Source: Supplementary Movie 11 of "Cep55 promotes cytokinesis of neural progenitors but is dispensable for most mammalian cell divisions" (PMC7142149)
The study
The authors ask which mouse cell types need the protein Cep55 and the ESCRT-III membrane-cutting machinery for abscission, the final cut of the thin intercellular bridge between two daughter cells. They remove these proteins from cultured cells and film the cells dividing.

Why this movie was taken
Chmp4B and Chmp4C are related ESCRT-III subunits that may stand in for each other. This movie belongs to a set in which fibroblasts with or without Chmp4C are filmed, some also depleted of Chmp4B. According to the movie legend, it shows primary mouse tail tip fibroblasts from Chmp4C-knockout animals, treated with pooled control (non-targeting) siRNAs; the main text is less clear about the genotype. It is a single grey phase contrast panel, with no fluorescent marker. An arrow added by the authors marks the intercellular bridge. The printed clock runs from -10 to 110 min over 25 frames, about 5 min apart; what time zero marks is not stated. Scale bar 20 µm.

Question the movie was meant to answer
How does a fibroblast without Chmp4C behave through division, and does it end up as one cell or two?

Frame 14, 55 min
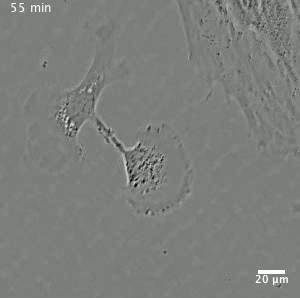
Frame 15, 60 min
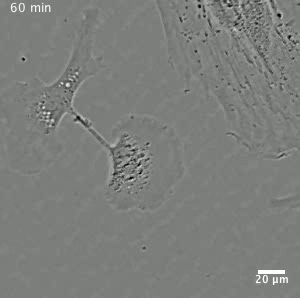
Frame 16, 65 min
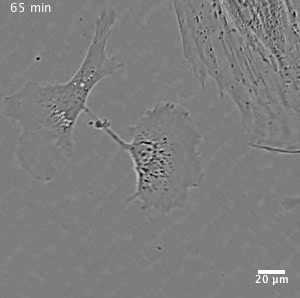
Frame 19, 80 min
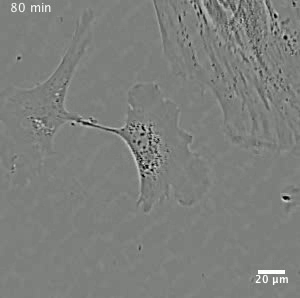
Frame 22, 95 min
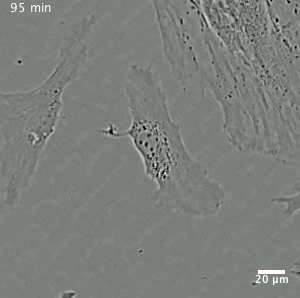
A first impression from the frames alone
The bridge arm thins to a thread, then becomes a thick cord again before it finally parts. At 60 min the arm beside the first daughter is packed with dense material. At 65 min it is a faint thread perhaps 1 µm wide, with beads piled up on the sister's side. At 70 min a tapered process from the first daughter runs into the thread, and by 80-90 min the arm is a continuous dense cord that does not part until 95 min. The bridge ends moved apart only slightly between 60 and 65 min, so stretching alone does not explain the thinning. In other cells, bridge narrowing near the midbody is usually described as leading to the cut. Here it looks reversible: cytoplasm may have flowed back into an uncut tube (inference). Alternatively, a cut at 65 min was masked when a process of the first daughter crawled along a residual tether and overlapped the sister's stump. In that case the 95 min event would be loss of adhesion between two already separate cells, and abscission would be dated about 30 min too late.

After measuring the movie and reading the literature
A cell bridge fades, then darkens before parting
In one dividing mouse fibroblast pair, one side of the connecting bridge turned very pale for 5-10 minutes and then dark again before the bridge parted at 90-95 minutes, but the film cannot show whether the tube narrowed, refilled, or had already been partly cut.

Limits first: this is one bridge, unlabelled, at 5 min intervals. Whether the membrane was cut, the tube narrowed or cytoplasm returned cannot be tested here, and 0 of 5 other movies show the event, mostly because they are too coarse.

The pair stays joined by a bridge 40-45 um long, with dense beads nearer daughter 1 (probably the midbody with debris; inferred). The reader saw daughter 1's arm thin to a thread at 65 min and become a thick cord again.

A local change is real. Daughter-1 arm darkness relative to the sister arm is 0.16 at 65 min (0.14-0.18 over jittered end points), 0.32 at 70 and 0.54-1.10 at 80-90. Beads, neighbour and sister arm are sharp at 65 min; 75 min is soft and ignored. "Thread" and "thick cord" are not supported: a continuous pale band with edges about 4.4 um apart is visible at 65 min, against 3.3 um in the dark arm at 85 min, both limited by optics and filtering. The pale core itself is close to background, and the sister arm also varies 3.5-fold, so darkness is a poor gauge of calibre.

End to end, the bridge did not lengthen from 60 to 65 min; the arm probably did not either, though the bead is ambiguous at 60 min. The bead cluster moved about 8 um toward the sister by 75 min and about 6 um back by 90, while a satellite bead stayed nearly fixed on the dish.

Darkness came back from the daughter-1 end: at 70 min that half was dark while a third of the arm was still pale. This fits refilling, but equally a process crawling along a tether, so I raised the early-cut rival to 18%. Against it, the sister-side remnant collapsed from 28.6 to 15.0 um only at 95 min, with nothing similar after 65, and the cluster was drawn back toward daughter 1. That shows a load-bearing link, not an open channel. My preferred reading, an uncut arm with redistributed contents, is about 48% likely.

The nearest paper opened, PMC10908825, shows in HeLa that microtubules are cut long before the membrane, leaving an unsevered bridge. Traction-loaded fibroblast bridges are also known. What remains new is the reversible paling of one arm in one cell. The source figures opened (5, 7, Supplementary 14-16) report outcome and timing, not bridge appearance, and this cell's timing looks ordinary. Nothing links the event to Chmp4C. It is mainly a caution against reading calibre or scission from phase darkness.

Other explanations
1. Microtubules lost or cut on the daughter-1 side with the membrane tube intact, later refilled: about 20%. For: in HeLa the microtubule cut precedes the membrane cut, with an unsevered membrane bridge in phase contrast (PMC10908825); the bead cluster shifts toward the sister just after paling. Against: no tubulin marker; re-darkening not described there.

2. Membrane cut near 65 min, masked by a process of daughter 1 crawling along a tether; 95 min is loss of contact: about 18%. For: dark taper at 70 min with a pale stretch ahead, and the pale fraction shrinking 0.91, 0.33, 0 from the daughter-1 end. Against: continuous pale band at 65 min; no recoil then, large recoil at 95 min; cluster drawn back. Not excluded.

3. Local height or phase-contrast null: about 14%. For: one frame carries most of the effect, 0.74 um pixels, filtered image, sister arm varies 3.5-fold. Against: beads, neighbour and sister arm are sharp at 65 min; a third of the arm is still pale at 70 min.

4. Stretch alone: disfavoured for 60-65 min (13.4 to 13.3 um, but bead identity uncertain), possible contributor at 65-75 min. It predicts the palest arm at its longest (70-75 min); the palest is 65 min.

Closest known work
PMC10908825 (opened, passages; nearest): HeLa, microtubule cut on average 185 min before the membrane cut, with an unsevered bridge. Same: an arm changes internally before physical parting. Differs: HeLa, ESCRT-dependent; no re-darkening in passages read.
PMC5823655 (opened, passages): human fibroblasts lacking midbody proteins part when migration stretches the bridge until rupture. Same: traction-loaded fibroblast bridge. Differs: pre-suspended cells, no reversal in passages read.
PMC9730121 (opened, passages): review of bridge tension and recoil, and of this paper's movies as possible mechanical rupture. Same: tension frame. Differs: no reversal in passages read.
What is left as new: only the transient paling and re-darkening of one arm, in one unlabelled cell. Four of six searches bore on this and returned no title or opening describing it; this is limited to titles and openings in the open-access set.

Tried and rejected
Whole-frame defocus (rejected at 65 min, accepted at 75). Stage drift (jumps up to 59 px): phase correlation error 0.84-0.99, replaced by NCC patches with mostly modest scores (about 0.2-0.66; weakest 17-18 and 18-19). Half-depth width: meaningless near noise. End-point and bead choice: jitter test run; the 65 min dip survives, ratios at 60, 85 and 90 min are loose. Fluorescence movies 8 and 9 for re-brightening: none by eye, not quantified, repeated frames. Search for the effect in coarse phase movies: not a fair test.

